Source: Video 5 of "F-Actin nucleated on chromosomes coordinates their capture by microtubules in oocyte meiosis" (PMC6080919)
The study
The authors image live starfish (Patiria miniata) oocytes entering meiosis after 1-methyladenine. The nucleus is about 70 µm wide, and earlier work showed that both actin filaments and microtubules are needed to gather its scattered chromosomes near the animal pole, where the spindle forms. The study asks how the two systems are coordinated.

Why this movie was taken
To follow the Arp2/3 complex, an actin nucleator, together with the chromosomes around nuclear envelope breakdown (NEBD). The oocyte expresses mEGFP-ArpC1, an Arp2/3 subunit (gray), and H2B-mCherry, a chromosome label (cyan). No drug treatment is mentioned for this oocyte. Single panel showing the nuclear area; the matching figure uses maximum-intensity projections of confocal z-stacks. 67 frames; no clock or scale bar is seen in the first and last frames, and the frame interval and scale are not stated for this movie.

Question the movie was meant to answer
Where in the nuclear region is the Arp2/3 marker found, and how do its location and intensity change over time relative to the chromosomes and their movements?

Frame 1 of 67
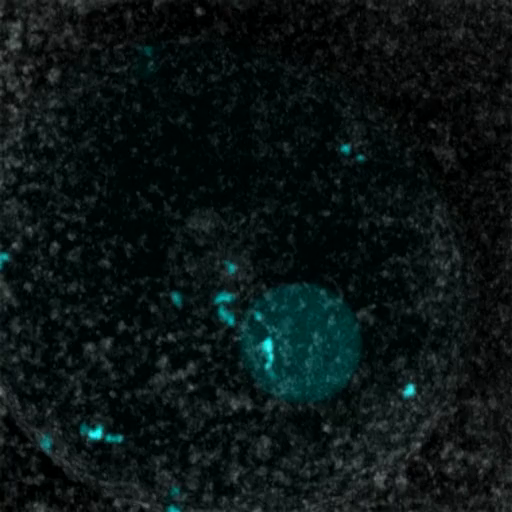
The starfish oocyte is still in meiotic prophase, with its large nucleus, the germinal vesicle, apparently intact. Its condensed chromosomes are scattered: H2B-mCherry marks separate compact bodies from the nuclear periphery to the interior, some too close together to count individually. The large H2B-positive sphere is most likely the nucleolus, which retains a pool of the histone. An elongated H2B body lies over or in it, several times larger than most isolated chromosomes and so probably a group of them, with a smaller body beside it.

In this species, 1-methyladenine activates Cdk1–cyclin B, which leads to NEBD. Earlier work indicates that an Arp2/3-dependent F-actin shell forms beneath the envelope and helps rupture it (PMC7028370). A contracting actin network then carries distant chromosomes toward the animal pole (PMC5788506), where centrosomal microtubules capture them, because microtubules alone cannot span so large a nucleus. Arp2/3 nucleates branched filaments from the sides of existing ones, so mEGFP-ArpC1 shows where such assembly could occur, though not the filaments themselves.

For now, ArpC1 is weak and speckled, with no bright shell at the nuclear edge and no clear enrichment around most chromosomes. The darker nuclear area suggests that much of the complex is excluded, although in a projection some speckles could be cytoplasm above or below. The test is whether ArpC1 gathers at the envelope or chromosomes, and whether it does so before they move.

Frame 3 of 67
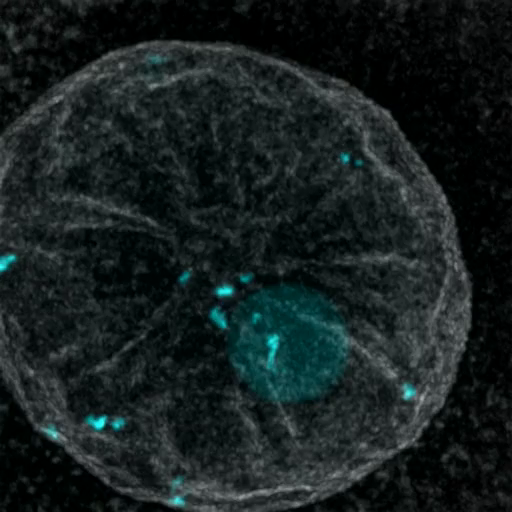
The oocyte has started NEBD: Arp2/3 is assembling into a shell along the nuclear boundary. ArpC1 first appears as a diffuse band at the rim, with faint streaks inside. One frame later it forms a sharper, layered shell, and the streaks have strengthened into lines that run inward from the periphery. Nuclear pores are probably already leaking, letting the complex reach filaments beneath the envelope. Whether ArpC1 entered from the cytoplasm or concentrated locally can't be settled here, since the surrounding cytoplasm looks darker and display scaling may contribute.

The streaks could be folds in the shell-lined envelope above or below, flattened by projection, or true actin bundles. The slightly uneven outline fits a boundary beginning to buckle.

Chromosomes have not gathered. Peripheral ones are nearly in place, while the central ones and nucleolus shift slightly. One streak points at a peripheral chromosome, but most chromosomes lack an obvious ArpC1 coat. Arp2/3 recruitment to the rim therefore precedes large-scale transport.

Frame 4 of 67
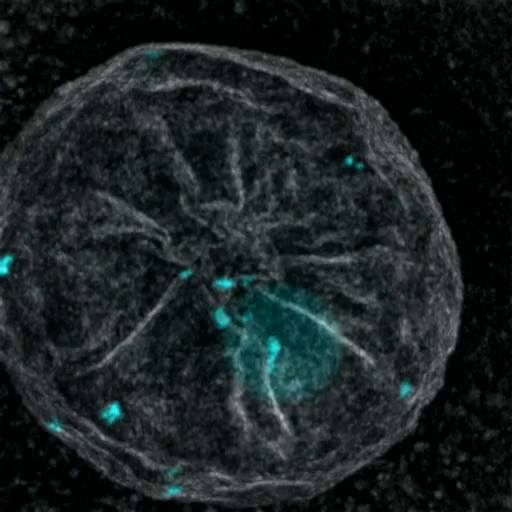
The Arp2/3-lined shell is now buckling as NEBD proceeds. ArpC1 at the rim splits into clearer overlapping layers, the outline flattens in places and draws slightly inward, and the faint streaks sharpen into curved ridges converging near the central chromosomes. This radial pattern favours folds in the envelope and its actin shell, seen face-on in projection, over bundles tethering chromosomes. The streak that had pointed at a peripheral chromosome now ends farther from it, weakening the tether idea. The convergence point may be where the envelope is pulled or anchored, perhaps by centrosomal asters, but microtubules are unlabelled here.

The nucleolus loses its crisp edge and dims on one side, so it is probably starting to disassemble and release its H2B.

Chromosomes still have not gathered. Central ones shift only slightly, and one peripheral pair now overlaps as a single body a little farther inward. Most still lack an obvious ArpC1 coat; ridges beside a few could be coincidental overlap.

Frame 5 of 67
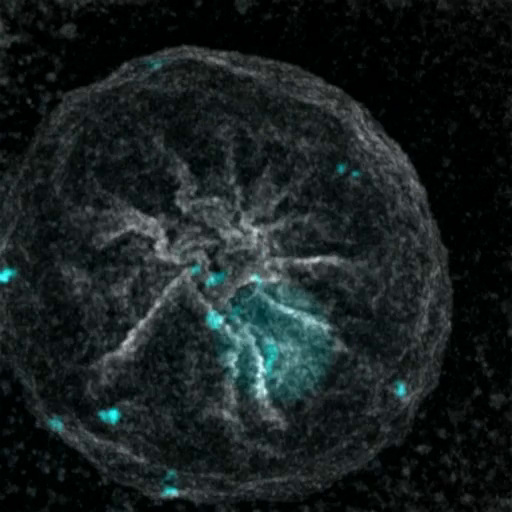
Arp2/3 is moving from a smooth shell to a crumpled central network, so the shell phase of NEBD is probably ending. ArpC1 at the rim becomes fainter and more diffuse, while the inner ridges brighten, thicken and turn ragged, and several lose their outer ends. The envelope and its actin shell are probably collapsing toward the convergence point; crowding of folded layers could raise the signal without new nucleation. Rim and centre change in opposite directions, so display scaling alone can't explain this.

The nuclear outline draws in, most clearly on the side near the nucleolus, which fits loss of envelope tension or contraction. The nucleolus persists but shifts with ArpC1 ridges crossing it, which in projection need not mean contact.

Peripheral chromosomes come a few percent closer to one another as the boundary they lie against draws in. In starfish oocytes, envelope collapse moves chromosomes before network contraction can be told apart from it (PMC5788506), so this slight approach need not mean active gathering. Central ones shift in different directions, and most chromosomes still lack a distinct ArpC1 coat.

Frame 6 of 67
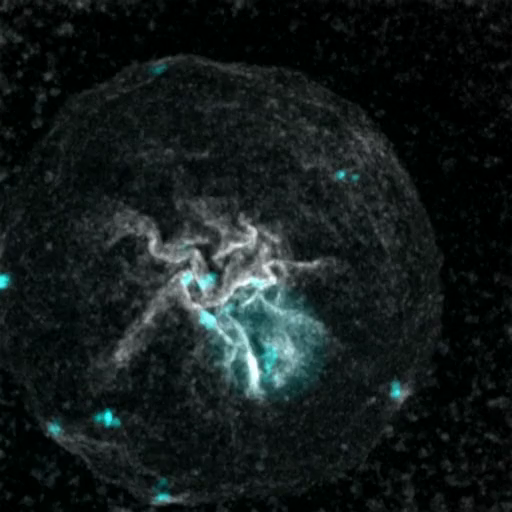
The shell's Arp2/3 is now leaving the nuclear rim while what remains is drawn into a compact, folded mass near the central chromosomes. The rim ArpC1 has faded to traces, and most outward-running ridges have shortened or vanished. The survivors are sharper, sinuous ribbons, which strengthens the reading of a crumpled envelope with its actin shell. Shell filaments are probably disassembling at the periphery as the slack membrane is pulled together, though what pulls it is not visible.

The nucleolus is softening but still a coherent sphere: its edge blurs, and ArpC1-positive strands and haze overlie it, either folds lying above or below or complex entering its loosening material.

Chromosomes still have not gathered. Many shift slightly in a shared direction, some toward the rim, suggesting drift of the whole nucleus. A faint ArpC1 patch now lies beside one peripheral chromosome, and rim signal touches a couple of others. This could be early recruitment to chromosomes or merely shell remnants; persistence after the rim clears would distinguish them.

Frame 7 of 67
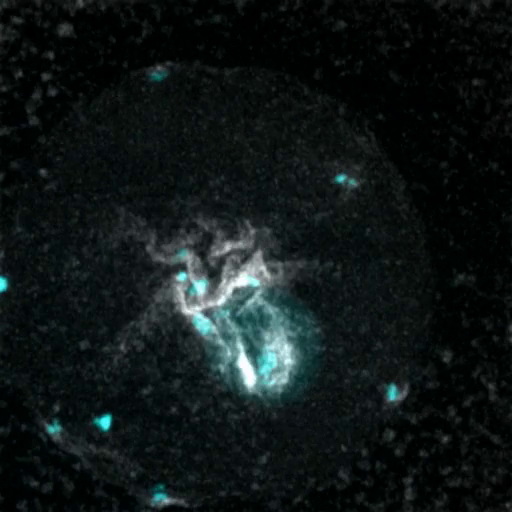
The shell's Arp2/3 is now being lost over most of the nucleus, while patches persist near chromosomes. The outer ridges fade largely in place, leaving ghosts along their former paths. This favours complex release or filament disassembly over the wholesale inward pulling I suggested earlier. The rim is nearly gone, and the remaining folded ribbon lies among the central chromosomes. With the shell cleared, the nuclear space shows more diffuse ArpC1 than the surrounding cytoplasm, the reverse of the first frame, so soluble complex has probably flooded in through the broken envelope.

The chromosome beside the lingering peripheral patch now has a clearer ArpC1 crescent at its outward side, although the nearby rim has cleared. This persistence favours local recruitment, though a shell remnant remains possible. Within the nucleolar region, ArpC1 concentrates around the embedded H2B body and in a bright strand alongside it; projection leaves true contact uncertain. Other chromosomes, including an isolated pair near the periphery, still lack an obvious coat.

The nucleolus remains a coherent sphere. Chromosomes shift mostly in a shared direction that fits nuclear drift, but peripheral ones also end about 1% closer to one another, probably still carried by the collapsing boundary.

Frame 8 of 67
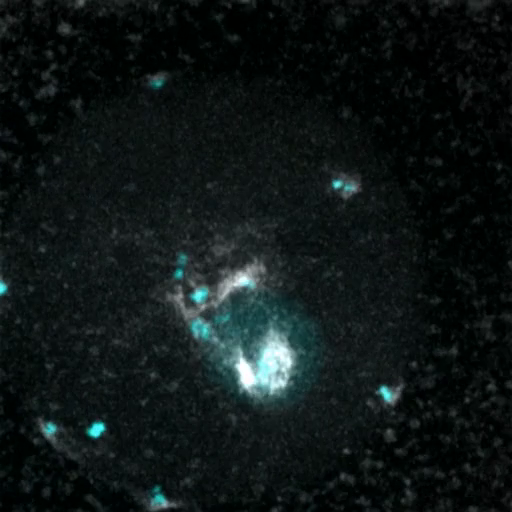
Arp2/3 is switching from shell remnants to chromosome-centred patches. The folded ribbon among the central chromosomes thins and loses its outer strands, so the shell's Arp2/3 is still being released or its filaments dismantled. Meanwhile ArpC1 brightens and fills in around the H2B body embedded in the nucleolar region. These opposite changes argue against display scaling alone.

The most telling case is the isolated pair near the periphery. It was bare one frame ago and now sits in an ArpC1 halo, although the rim beside it had already cleared. That favours local recruitment over leftover shell, probably with chromatin or chromosome-bound factors activating Arp2/3 to nucleate new actin. Several other peripheral chromosomes carry asymmetric patches, often on the outward side, and those near the lingering rim remain ambiguous. One chromosome set slightly inside the periphery still lacks a clear coat, so recruitment is not synchronous.

Chromosomes mostly shift together, which fits drift, but on average the peripheral ones again end about 1% closer to one another. They still lie at the shrinking nuclear edge, so boundary collapse could carry them. Patches therefore appear while a slow approach is already under way.

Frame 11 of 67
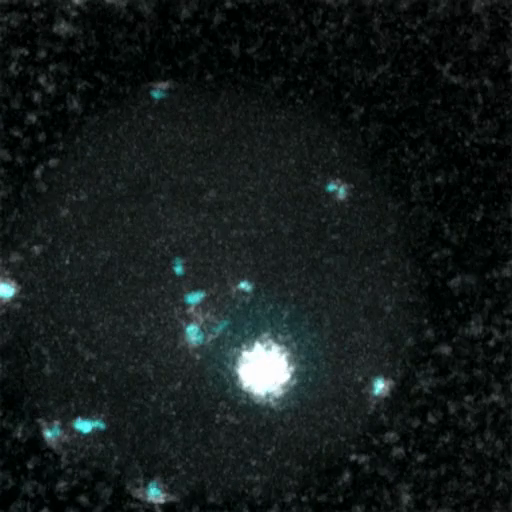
Arp2/3 is finishing its switch from the shell to chromosome-centred patches, while the slow approach of peripheral chromosomes continues. The folded ribbon fades until almost none is left among the central chromosomes. Only then does a faint ArpC1 mesh appear between the chromosomes next to the nucleolus, which favours fresh recruitment, though it is new in this frame.

Around the H2B body embedded in the nucleolar region, the strand and patch merge into a compact, ragged-edged ball, probably dense branched actin growing around chromatin. Saturated signal now hides that body. The surrounding nucleolar H2B has dimmed and lost its edge, so the nucleolus is dispersing.

Peripheral chromosomes on opposite sides each shift slightly inward, closing on one another by just over 1% per frame, which drift alone cannot explain. Most still sit at the nuclear edge, so boundary collapse may contribute alongside network contraction. Several keep ArpC1 on their outward side; patch growth could push them, or network contraction could pull them. The bare chromosome set inside the periphery elongates without a clear coat or inward motion, perhaps by unfolding or turning.

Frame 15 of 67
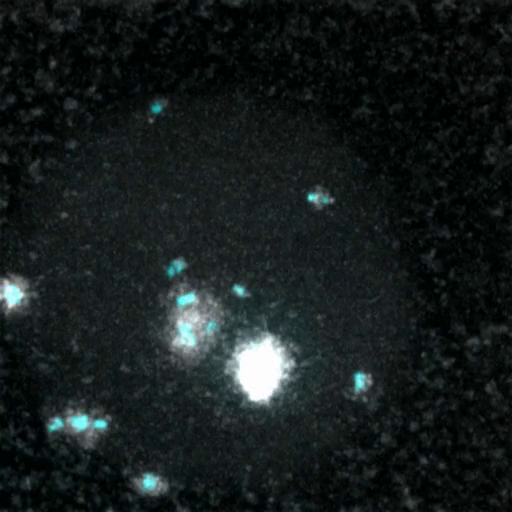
Arp2/3 patches are maturing around chromosomes while peripheral chromosomes keep moving steadily inward. The faint ArpC1 mesh beside the nucleolus spreads and brightens frame by frame into a shared cloud around three chromosomes, so it was genuine recruitment, probably building branched actin. The saturated ball elongates and grows a fringe of fine spikes, perhaps filaments extending outward. H2B haze around it keeps fading as nucleolar material disperses.

Chromosomes on opposite sides advance toward the interior while the central group only drifts sideways. The topmost chromosome moves clearly despite a small, weak patch, so patch growth is unlikely to set the pace. Contraction of a nucleus-wide actin network fits better, though the filaments are unlabelled here.

The elongated "bare" chromosome resolves into two bodies, so separating neighbours explain its shape better than unfolding. Both now lie in ArpC1 haze. Recruitment remains asynchronous: one central chromosome near the nucleolus still lacks a clear coat.

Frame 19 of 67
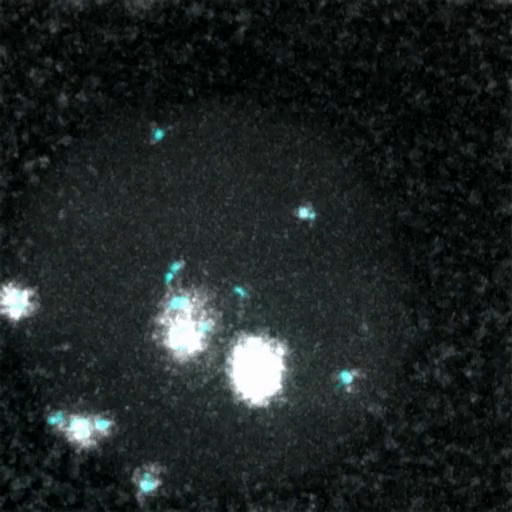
The oocyte is drawing in distant chromosomes while Arp2/3 builds up mainly around chromosomes that hardly move. ArpC1 steadily brightens in the cloud around the three central chromosomes until it nearly hides the lowest one, and the patch on the far-left chromosome grows into a ragged rosette. This probably reflects continued branched-actin nucleation at chromatin. The saturated ball enlarges slightly and loses its clearest fine spikes.

The topmost and two right-hand chromosomes keep moving inward despite small patches, and the far-left one advances from the opposite side with a large patch, whereas the lower-left and bottom chromosomes stay almost in place. Patch size therefore does not predict speed, which further weakens the idea of patch-driven propulsion. The bottom chromosome's ArpC1 now lies toward the interior, so even the outward bias is not general. Speed broadly rises with distance from the slow lower-left, bottom and central chromosomes. In earlier work, the network contracts homogeneously while attachment to the cortex gives transport its direction (PMC5788506). An anchor near these slow chromosomes would fit that, though neither filaments nor pole is marked.

The central chromosome near the ball still lacks a clear coat and barely moves.

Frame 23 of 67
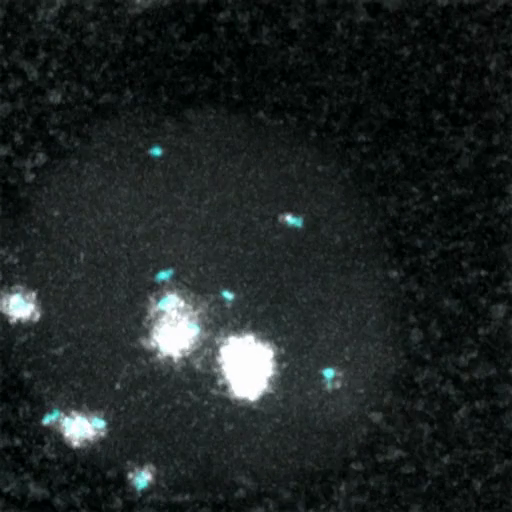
The oocyte is now carrying central as well as peripheral chromosomes toward a region between the lower-left group and the central chromosomes, while the lower-left group and the far-left chromosome stay almost still. The central chromosome near the ball travels steadily despite lacking a coat, so an obvious ArpC1 patch is not needed for motion. The topmost and right-hand chromosomes move farthest and central ones less, while the bottom one creeps toward the lower-left group. This graded convergence rules out simple drift and fits a network contracting throughout the nuclear space at little more than 1% per frame, though neither filaments nor anchor is labelled.

Arp2/3 is meanwhile redistributing among patches. The topmost chromosome loses nearly all its ArpC1 yet keeps moving. The upper-right pair carries its small patch in front, the right-hand one behind, which again argues against propulsion. The central cloud tightens around a brighter core, probably through continued nucleation or compaction. Fine fringes reappear around the ball, so the spikes are recurrent rather than a single short-lived phase.

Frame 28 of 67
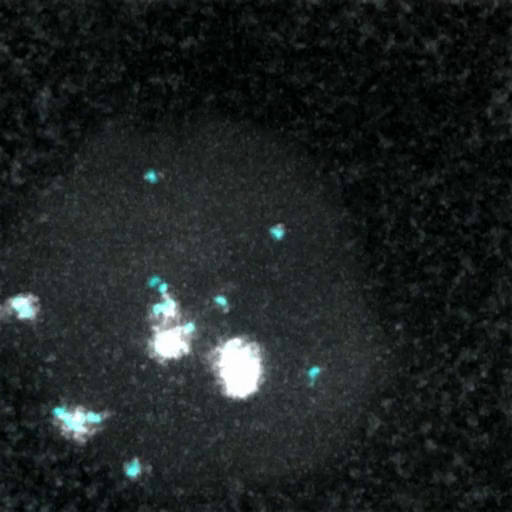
The oocyte has passed from building chromosome-centred Arp2/3 patches to dismantling them, while transport continues. ArpC1 shrinks around the saturated ball, fades from the haze of the central cloud and thins over the lower-left group and far-left chromosome, uncovering chromosomes. The bottom and right-hand chromosomes lose much of their small patches. The diffuse nuclear signal does not fade in step, so bleaching alone is unlikely; complex is probably leaving as branched actin turns over faster than it is nucleated.

The topmost and right-side chromosomes keep advancing with almost no ArpC1, so dense local patches are not needed to sustain motion. The bottom chromosome now moves inward too, while the lower-left group barely shifts. Distances among peripheral chromosomes shrink by about 2% per frame, toward a focus that, in projection, still lies between the lower-left group and the central chromosomes. The ball and cloud shift along as well, as if carried.

Above the cloud, one H2B body resolves into two and turns diagonally, perhaps halves of a bivalent reorienting or two neighbouring chromosomes separating.

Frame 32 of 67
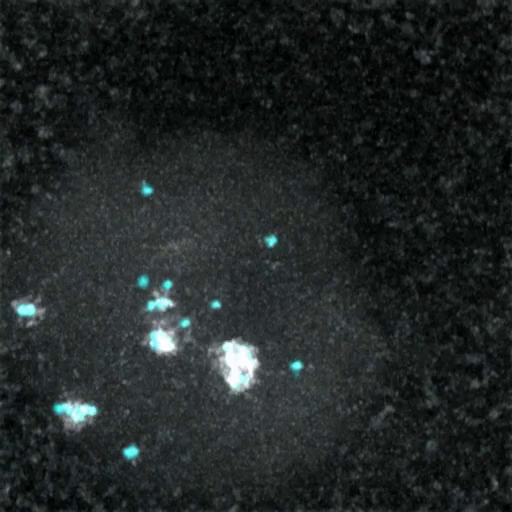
The oocyte continues to dismantle its Arp2/3 patches while drawing the chromosomes closer together. ArpC1 around the large ball stays saturated at first, then breaks into uneven bright patches, revealing H2B at opposite ends. The ball therefore probably holds more than one chromosome, or a single extended one. The ArpC1 bridge in the central cloud thins and the lower-left coat retreats to its outward side, probably because branched actin is turning over without replacement.

The topmost, right-side and bottom chromosomes still advance from different directions with little or no ArpC1 around them, so this inward transport outlasts the dense coats. A contracting network still fits, although microtubule capture could now contribute, and neither is labelled.

The two H2B bodies above the cloud separate further in opposite directions; neighbouring chromosomes are likelier than bivalent halves, which should stay joined until anaphase I. Local forces must therefore act alongside the shared convergence. A faint ArpC1 streak also persists above them, away from any chromosome; its identity is unclear.

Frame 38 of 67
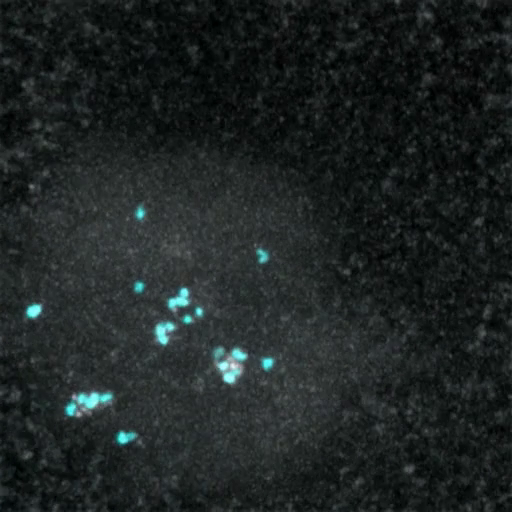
The oocyte has nearly finished removing its chromosome-centred Arp2/3 patches, and gathering continues without them. ArpC1 disappears from the far-left chromosome first, then from the central group. The large ball clears last, leaving traces between its chromosomes and among the lower-left ones. Branched actin is probably disassembling too, though filaments are unlabelled.

The dissolving ball exposes at least four H2B bodies, so it enclosed a cluster of chromosomes under one shared ArpC1 coat.

The topmost and right-hand chromosomes travel farthest, while the central ones close ranks; one of the separating bodies above the cloud joins them as the other barely moves, which supports distinct chromosomes. Movement is steady, with no abrupt jump as coats vanish. The bottom chromosome stretches toward the interior, perhaps bivalent tension from microtubules at kinetochores, or simple rotation. If dense actin blocked microtubule access, its loss would now permit capture, but this movie cannot show that directly.

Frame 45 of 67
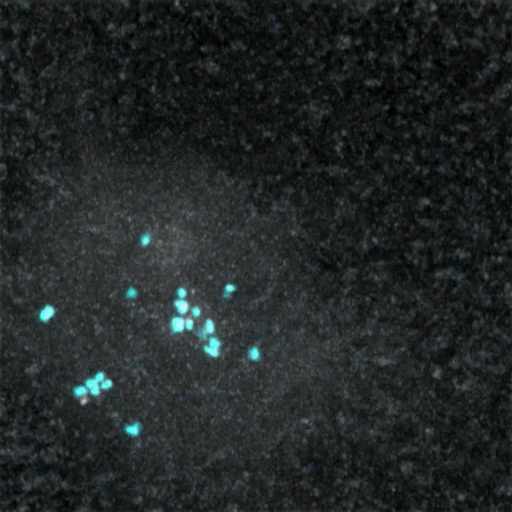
The oocyte now moves its chromosomes more independently, which probably marks a growing contribution from microtubule capture. As the last ArpC1 leaves the dissolved ball, its cluster splits: two bodies set off toward the central group first, and the lower ones follow in the last few frames. A uniformly contracting network would not readily separate neighbours like this, whereas capture one by one would. The branched actin may have held them together or shielded them from microtubules.

The upper-right chromosome moves in bursts although it was already bare, and in the last frame it covers several times its usual step, while the topmost keeps creeping. Loss of its own coat therefore cannot be the trigger; arrival of a microtubule could be, though none is labelled.

The lower-left row compacts and shifts inward, with ArpC1 left mainly as a spot on its outward side, while a diffuse ArpC1 haze persists between the topmost chromosome and the central group. In projection the point of convergence shifts toward the central group, as expected if pulling by spindle asters takes over from the network. One lone body beside it still drifts slightly outward, probably not yet captured.

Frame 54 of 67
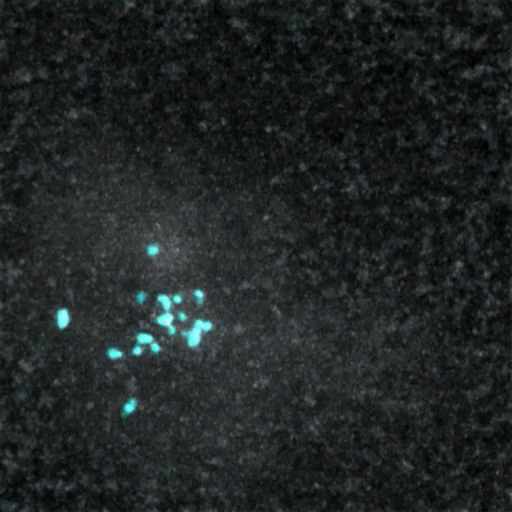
The oocyte is now bringing chromosomes together in separate, asynchronous runs, which suits microtubule capture better than one shared contraction, though microtubules remain unlabelled. The upper-right chromosome completes its run first, and the right-hand one then jumps inward and merges with the cluster released from the ball. The lower-left group creeps at first, splays into separate bodies, then surges inward over the last frames with one member trailing. The topmost chromosome advances and then stalls, while the far-left and bottom ones move slowly.

Dense ArpC1 remains only as small spots. The one outside the lower-left group persists early and is gone before the surge, so any dense branched actin there had probably disassembled. That order would allow, but does not show, release for microtubule capture. A diffuse ArpC1 haze also stays in place beside the stalled topmost chromosome, so this is a standing domain and not a chromosome coat.

The central chromosomes also shift toward the arriving group, so they are not a fixed focus; the focus may lie between the two, or at more than one aster. The lone body beside them now edges inward, reversing its earlier outward drift.

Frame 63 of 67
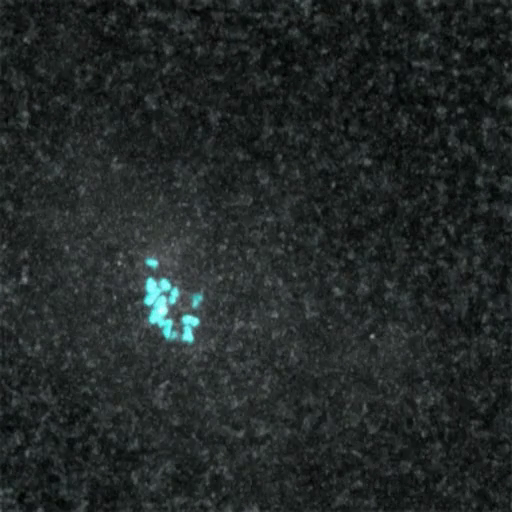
The oocyte has brought nearly all visible chromosomes into one assembly through successive inward runs, consistent with separate microtubule capture. The lower-left bodies join the central group first and their trailing member follows. The far-left and bottom chromosomes linger, then accelerate inward at about the same time and merge with the assembly. Both had long been free of dense ArpC1, so shedding an Arp2/3 coat cannot be the immediate trigger; newly arrived microtubules are a likelier one, though unlabelled.

The far-left body briefly splits into two during its run, so it is probably two neighbouring chromosomes. The bottom one shows two lobes along its path, fitting a pulled bivalent or two close chromosomes.

The central group shifts little as these arrive, which makes it the late focus. The topmost chromosome creeps closer, and a dim body on the opposite flank stays apart. No ArpC1 coats return; only a faint haze persists near the topmost chromosome. The chromosomes form an irregular cluster, not yet a recognisable metaphase plate.

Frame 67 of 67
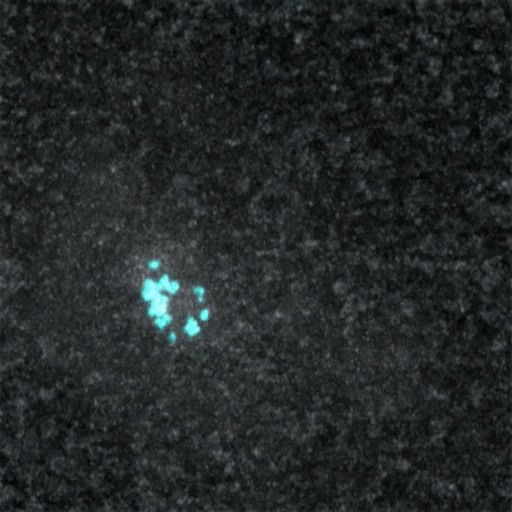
The oocyte has largely finished long-range gathering and is now rearranging its chromosomes locally, probably as an early spindle forms. The irregular cluster opens into a rough ring: the main group rounds up, a small body separates from its lower end, and the lower-right group loosens as one member moves outward while the others draw together. The dim flank body stays apart but now fits into this arc. In other cells, prometaphase chromosomes often form a ring around the nascent spindle. Here the clear centre could hold spindle microtubules, although none are labelled and projection could create the gap. The focus may therefore be that space, not the central group as I proposed.

The topmost chromosome barely moves and remains just outside the ring. A diffuse ArpC1 haze beside it becomes slightly clearer, perhaps at the animal-pole side, but no dense coats return. Over the movie, Arp2/3 went from shell to chromosome patches to dispersal, and the late inward runs came after the patches were gone.

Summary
The oocyte gathers its scattered chromosomes as Arp2/3 moves from nuclear shell to chromosomes and then disperses. No frame interval is given, so times are frame numbers. In frame 1 the nucleus appears intact and ArpC1 is weak and mostly excluded. By frames 3–4 ArpC1 lines the nuclear boundary and marks inward folds, probably the buckling envelope with its actin shell. This remnant crumples and fades in frames 5–11, leaving diffuse ArpC1 higher in the nuclear space than in the cytoplasm. Patches form on chromosomes from about frame 7 and stay prominent through about 23. Peripheral chromosomes already approach one another slowly as the boundary collapses (frames 4–11). From about 11 to 35 they converge at roughly 1.5–2.5% per frame, faster between more distant pairs, including chromosomes with little or no coat. This fits the homogeneously contracting actin network of earlier work (PMC5788506). Dense patches shrink from about frame 24, and only traces remain at 38. Gathering continues in separate, asynchronous runs until about frame 62, some several times faster than the earlier convergence, probably through microtubule capture. By frame 67 the chromosomes form a rough ring, perhaps around an early spindle. Neither filaments nor microtubules are labelled, so both motors of transport are inferred.

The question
ArpC1 concentrates first at the nuclear boundary (frames 3–4), then in collapsing folds (5–7), and then around chromosomes (8–23), unevenly and asynchronously. The patches fade mainly between frames 24 and 38, with small spots lasting somewhat longer. Slow approach starts before or as patches form, continues in nearly bare chromosomes (19–28), and persists after dense coats are lost (38–62). Patch size does not predict speed, and the fastest runs come only after the coats are gone.

The movie clearly answers where and when the marker appears. It only partly answers how it relates to movement: it gives the order of events, not the cause. It cannot show whether Arp2/3 was actively nucleating actin, or whether patches delay microtubule capture.

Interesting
First, patches differ greatly in size. At frame 19 the nucleolus-associated cluster is saturated while a chromosome nearby is bare. Crowding or nucleolar material could boost recruitment, but the far-left body, only one or two chromosomes, also has a large patch. The difference is clear, its cause uncertain. Unsaturated 3D imaging of ArpC1 per chromosome, with nucleolar displacement, would test it.

Second, the ball contains at least four H2B bodies (frame 38) that separate once its ArpC1 is gone (by 45). Branched actin might hold neighbours together or shield them from microtubules. The order is well supported, the mechanism only a guess. Imaging microtubules while acutely inhibiting Arp2/3, or stabilising actin, would test it.

Third, a diffuse ArpC1 haze stands out from about frame 32, close to where the shell folds had converged, and stays nearly in place to the end while chromosomes gather beside it. In a side view of another oocyte from this study (Video 2), the crumpled shell is drawn to the cortex beside the nucleus. The haze could therefore mark the animal-pole side or actin near an aster, or simply out-of-plane cytoplasm. Its persistence is clear, its identity uncertain; 3D imaging with F-actin, centrosome and membrane markers would discriminate.

